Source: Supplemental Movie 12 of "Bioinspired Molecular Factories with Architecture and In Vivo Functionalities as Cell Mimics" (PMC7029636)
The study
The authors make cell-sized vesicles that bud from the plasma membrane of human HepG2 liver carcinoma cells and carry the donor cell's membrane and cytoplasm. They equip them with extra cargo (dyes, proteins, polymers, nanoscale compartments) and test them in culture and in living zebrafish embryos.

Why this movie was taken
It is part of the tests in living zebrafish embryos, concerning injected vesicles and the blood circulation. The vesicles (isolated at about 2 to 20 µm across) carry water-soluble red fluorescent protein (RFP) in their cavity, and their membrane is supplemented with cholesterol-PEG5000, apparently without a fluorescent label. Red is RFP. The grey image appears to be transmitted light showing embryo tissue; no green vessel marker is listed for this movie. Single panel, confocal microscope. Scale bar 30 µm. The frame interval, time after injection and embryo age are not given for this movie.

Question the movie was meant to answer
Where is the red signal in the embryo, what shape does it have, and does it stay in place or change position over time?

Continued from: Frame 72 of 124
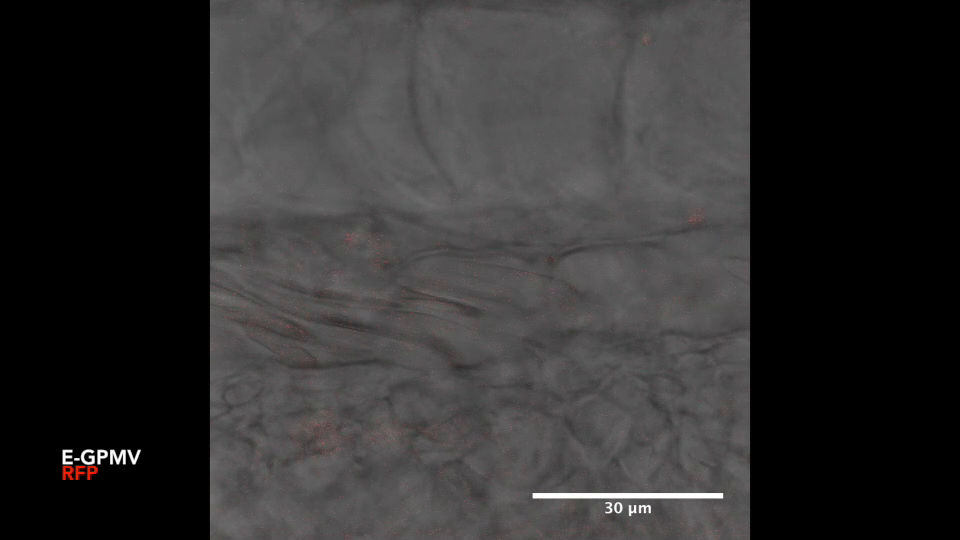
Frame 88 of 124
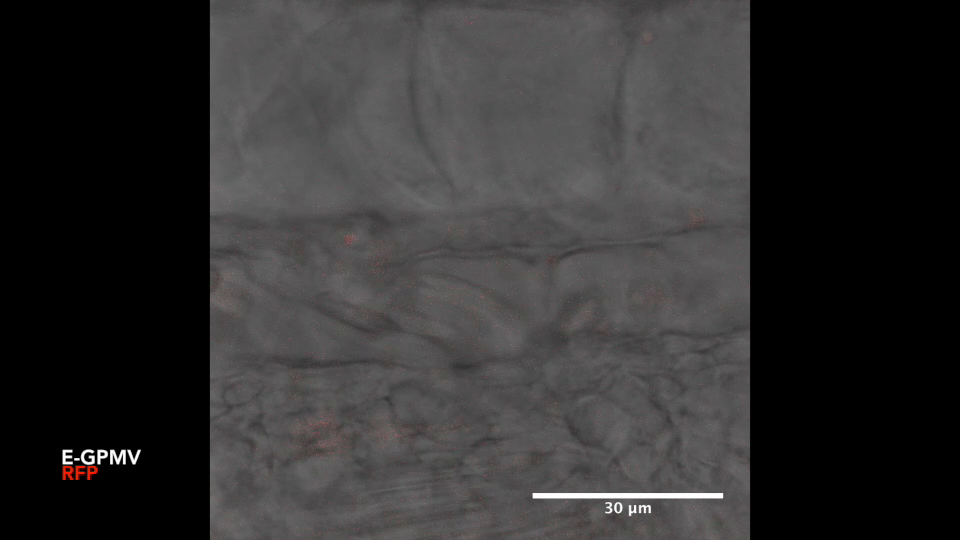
The circulation keeps renewing its cells, and the deeper stream has come back into view. Fine, nearly parallel streaks tens of µm long, like those present at the start and faint in the last few scans, again lie well below the main vessel and change from scan to scan, as fast blood in the vein would produce. The notochord and fixed tissue stay sharp and in place, so a focus shift does not explain their return. They tilt opposite to the streaks above, which may simply follow the vein's course. Moving profiles also connect them with the bend through the tissue between, so blood probably passes between artery and vein here and runs opposite ways in the two. Which way is still not read from single cells.

In the main vessel, dark erythrocytes curving toward the partition have given way to fewer, paler profiles. Single cells appear in the far segment in differing poses, so none has clearly lodged.

One curved profile reaching into the bend carried more RFP-channel speckle than its neighbours in the first of these scans and was then gone; it was still some tenfold weaker than the earlier bright pair. Weak signal over a pale body at the vessel's near end and a patch in the far segment is no stronger than over ordinary erythrocytes. The older deposits remain fixed.

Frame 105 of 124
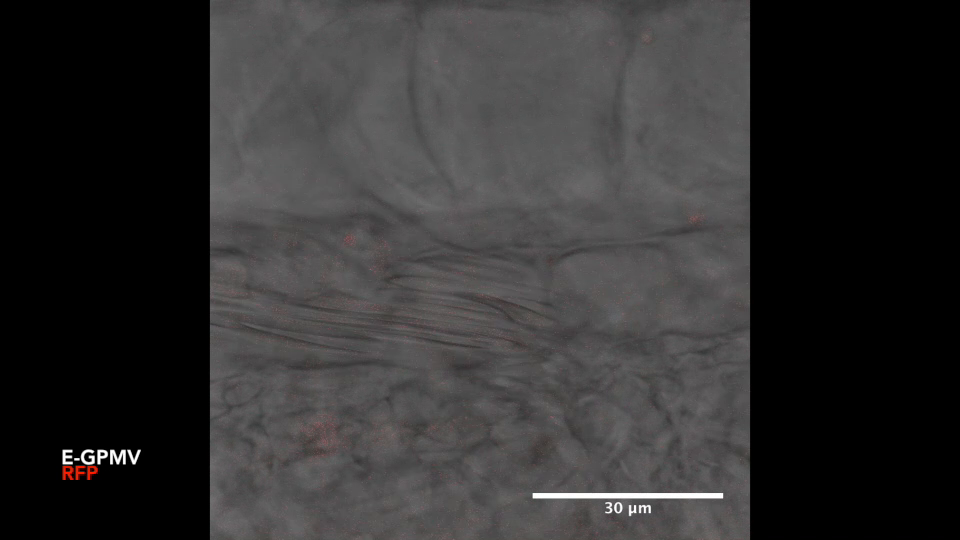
Blood in the main stream has probably sped up again, while cells just beyond the bend move more slowly. Over four new scans, slanted erythrocytes became long, nearly parallel streaks ending near the partition. Beyond it, a dark angular body about 9 µm wide came and went, then two compact, rounded profiles about 8–10 µm long appeared; that segment is now nearly clear. Because those rounded cells were scanned alongside the streaks, the contrast reflects a local difference in speed, not just heartbeat timing. It favours a slower side space that cells do enter, or the main stream leaving focus at the bend.

Streaks in the deeper tissue reached up toward the bend in the middle of this interval, consistent with a connecting channel, and the deepest have now faded. The notochord and surrounding tissue stay in focus and in place, so the fading probably reflects changing cell traffic or speed in the presumed vein. Near the vessel's near end, shifting profiles along the notochord's lower edge suggest cells passing there too.

Both weakly speckled profiles from the last scan vanished in the first new one, so neither had visibly lodged. The new rounded cells carry only faint speckle, while the older deposits stay fixed.

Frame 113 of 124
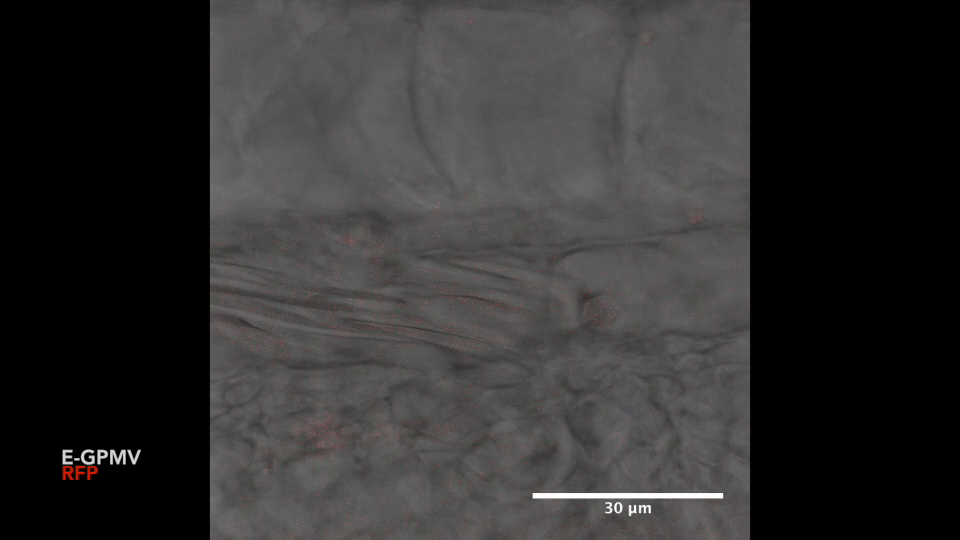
Blood is still streaming fast along the main vessel up to the bend, and a small round body about 5–6 µm wide has appeared just beyond it. Its RFP-channel speckle is as weak as that over ordinary erythrocytes, including the rounded cells seen there before. It is therefore most likely an erythrocyte seen face-on or tilted; its size and shape would also suit a vesicle holding little or no RFP, but nothing in the signal singles it out.

Two new scans cover this interval. In the first, a dark wedge and a pale, rounded outline lay at the partition, with no comparable body. Whether they moved on to become this body or were replaced is unclear, and one sighting cannot show whether it is lodging.

Meanwhile, long streaks persist in the main stream, supporting a local speed difference at the bend. Curved profiles have changed in the tissue below, probably cells passing through venous spaces. The older deposits keep their places, though the one at the vessel's upper border is fainter.

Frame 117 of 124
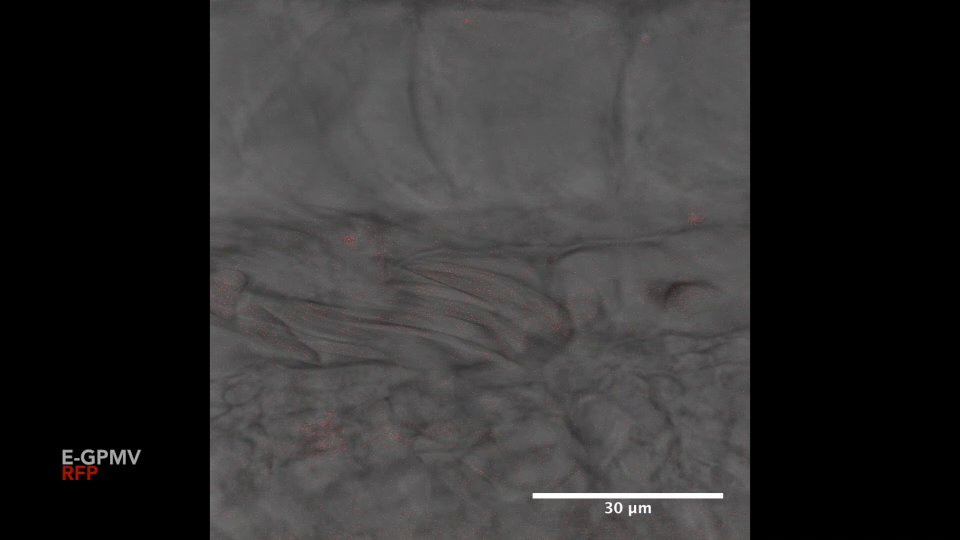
Blood has renewed the vessel's contents in the single new scan of this interval, and the small round body just beyond the bend no longer holds its place. Only a blurred patch with weak RFP-channel speckle lies near its old position, so it was probably carried off or replaced, although a slight defocus of the same body remains possible. A dark-rimmed, crescent-like profile about 9 µm wide now lies some 14 µm farther into that segment. It is probably a tilted erythrocyte, and cannot be matched to the round body.

The main stream's streaks again arch down into a hook at the partition, a recurrence that supports a real turn. At the near end, a folded, dark-edged profile, perhaps overlapping erythrocytes, carries only weak speckle. Profiles in the tissue below changed too, probably cells in venous spaces.

The older deposits stay fixed, and the one at the vessel's upper border is distinct again, so its recent fading was scan-to-scan variation rather than loss of material.

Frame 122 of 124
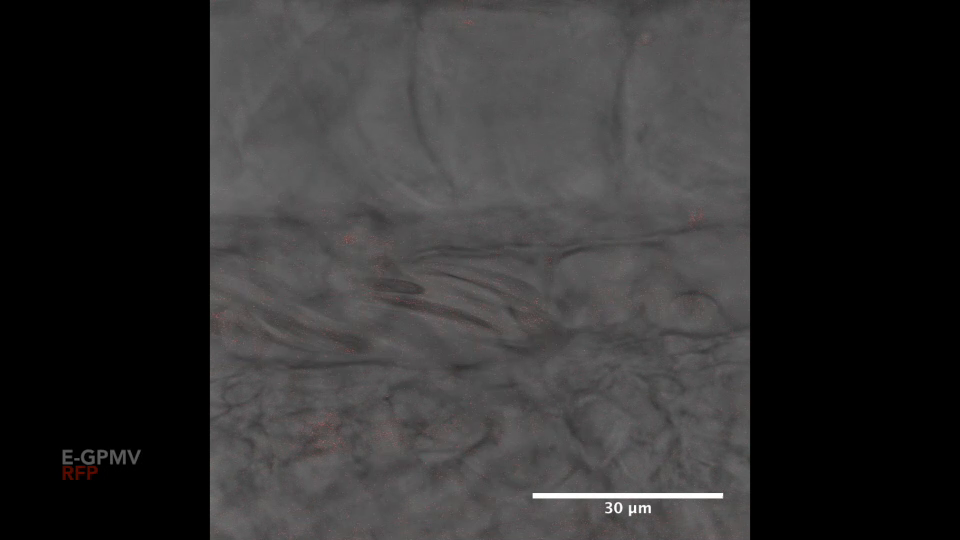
Blood in the main stream has probably slowed somewhat in the one new scan of this interval. A compact erythrocyte about 8 µm long and 2–3 µm wide, seen edge-on, now lies beside a stretched profile near 19 µm, where long streaks dominated before. The folded cells at the near end are gone, so they had not stuck to the wall.

Beyond the bend, a pale rounded outline about 7 µm wide lies within a few µm of where the dark crescent was. It could be that erythrocyte, tilted and lingering in slower flow, or a replacement. It carries only weak RFP-channel speckle, as do a small patch at the hook and a profile at the near end, and none is a convincing vesicle.

The older deposits still hold their places. Near its end, the movie supports fixed faint signal of uncertain identity, plus one bright pair that passed through with the blood and has not been seen again.

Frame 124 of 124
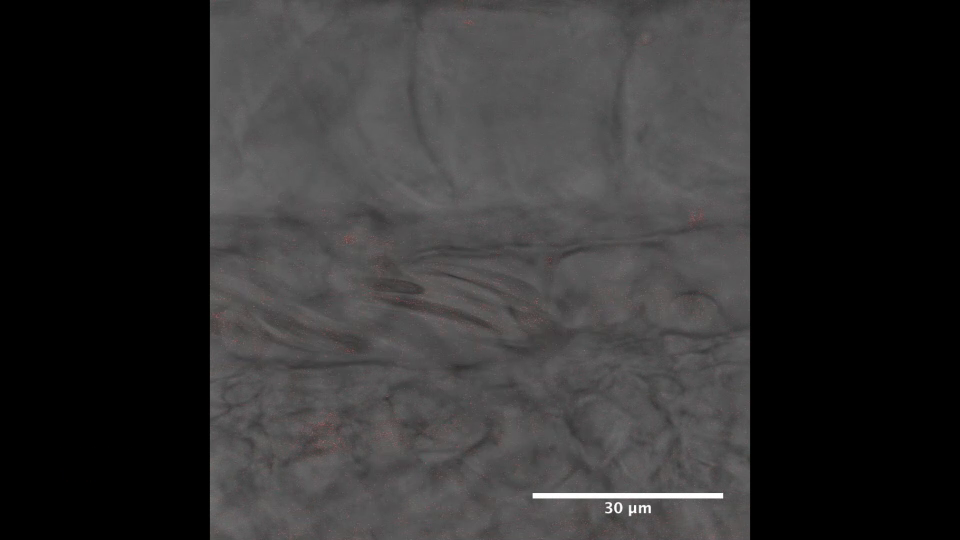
The circulation shows nothing new as the movie ends: the compact erythrocyte, the stretched profile beside it and the pale rounded outline beyond the bend all keep exactly the same shapes and places. Cells in moving blood could not do this across separate scans, so this is the last scan repeated. Whether the rounded cell beyond the bend was lingering in slower flow or merely passing therefore stays undecided, and the unchanged RFP-channel deposits gain no further support as retained material.

Across the movie, strong RFP signal appeared only as one pair of elongated bodies, which were in the vessel in one scan and gone by the next. They fit circulating vesicles, though RFP-loaded blood cells remain possible. The faint, irregular deposits along the notochord–vessel border and in the tissue below stayed fixed throughout, as captured vesicle material or autofluorescence would; an uninjected embryo imaged the same way could help separate these.

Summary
In this zebrafish embryo, blood runs through a large vessel beneath the probable notochord, most likely the main artery. A probable vein and cell-rich stroma lie below. Erythrocytes were replaced in every one of the 30 distinct scans, shifting between compact ovals or spindles (frames 2, 36, 122) and long streaks (frames 6, 56, 105). Scan-smeared cells in pulsatile flow would look like this, though speed and direction could not be measured. The main stream repeatedly curved down near a thin partition. Moving profiles continued from there through the tissue below to a deeper stream, seen from frame 1 and coming and going later. The notochord stayed sharp and still throughout, so this is blood passing between artery and vein rather than a change of focus, most likely through a connecting branch. In other zebrafish embryos the artery drains to the venous plexus through one or a few branches around 48 hours (PMC10706262).

RFP behaved in two ways. Two strongly RFP-filled bodies, probably vesicles, appeared in the lumen at frame 36, were gone by frame 40 and occur in no other scan. Faint deposits along the notochord–vessel border and in the tissue below stayed fixed from frame 1 to 124. Unchanged frames, such as 9, 14 and 124, are repeated scans rather than stalled blood. Real times are unknown because no frame interval is given.

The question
The movie answers this partly. Strong RFP lay inside the vessel only in the scan shown at frames 36–39, as two elongated bodies about 10–13 µm long and 5–7 µm wide, filled throughout; one was a smooth oval, the other dimmer and tapered. They did not stay: frame 40 shows neither, so blood probably carried them away, although their movement was not followed and loss of focus is possible. Weak RFP-channel signal kept its place in every scan, as puncta about 2 µm wide at the notochord–vessel border and a diffuse patch about 8 µm across below. Very faint speckle also moved with the erythrocytes, more than tenfold weaker than the bright pair. The movie cannot establish that the bodies are vesicles, whether the faint signal is RFP, or how long vesicles circulate.

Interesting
1. The RFP-filled bodies are elongated, not round, and resemble nearby erythrocytes, though wider (frame 36). In another movie of this paper (Movie 11), a vesicle held in place while blood streamed past stayed round, about 6 µm across. Flow or scan motion may stretch moving vesicles, or blood cells may have acquired RFP. I am unsure which. Fast imaging with a membrane label on the vesicles and an erythrocyte reporter line would separate these.

2. Rounded cells appeared just beyond the partition while streaks filled the main stream (between frames 88 and 105). The partition may be an endothelial pillar, as described in the caudal artery near its loop to the vein (PMC10706262). Slower flow behind it could give vesicles longer contact with endothelium. I am moderately confident of the speed difference and of a branch here, less so of a pillar. An endothelial reporter with high-speed velocity mapping could test it.

3. Faint fixed signal also sits near notochord cell walls, where blood normally does not reach. This makes autofluorescence plausible there, while macrophages or scavenger endothelium, which clear nanoparticles in the caudal vein (PMC9665412), could hold vesicle material in the tissue below. My confidence in either source is low. Uninjected siblings, spectral imaging, and macrophage and endothelial reporters would help.

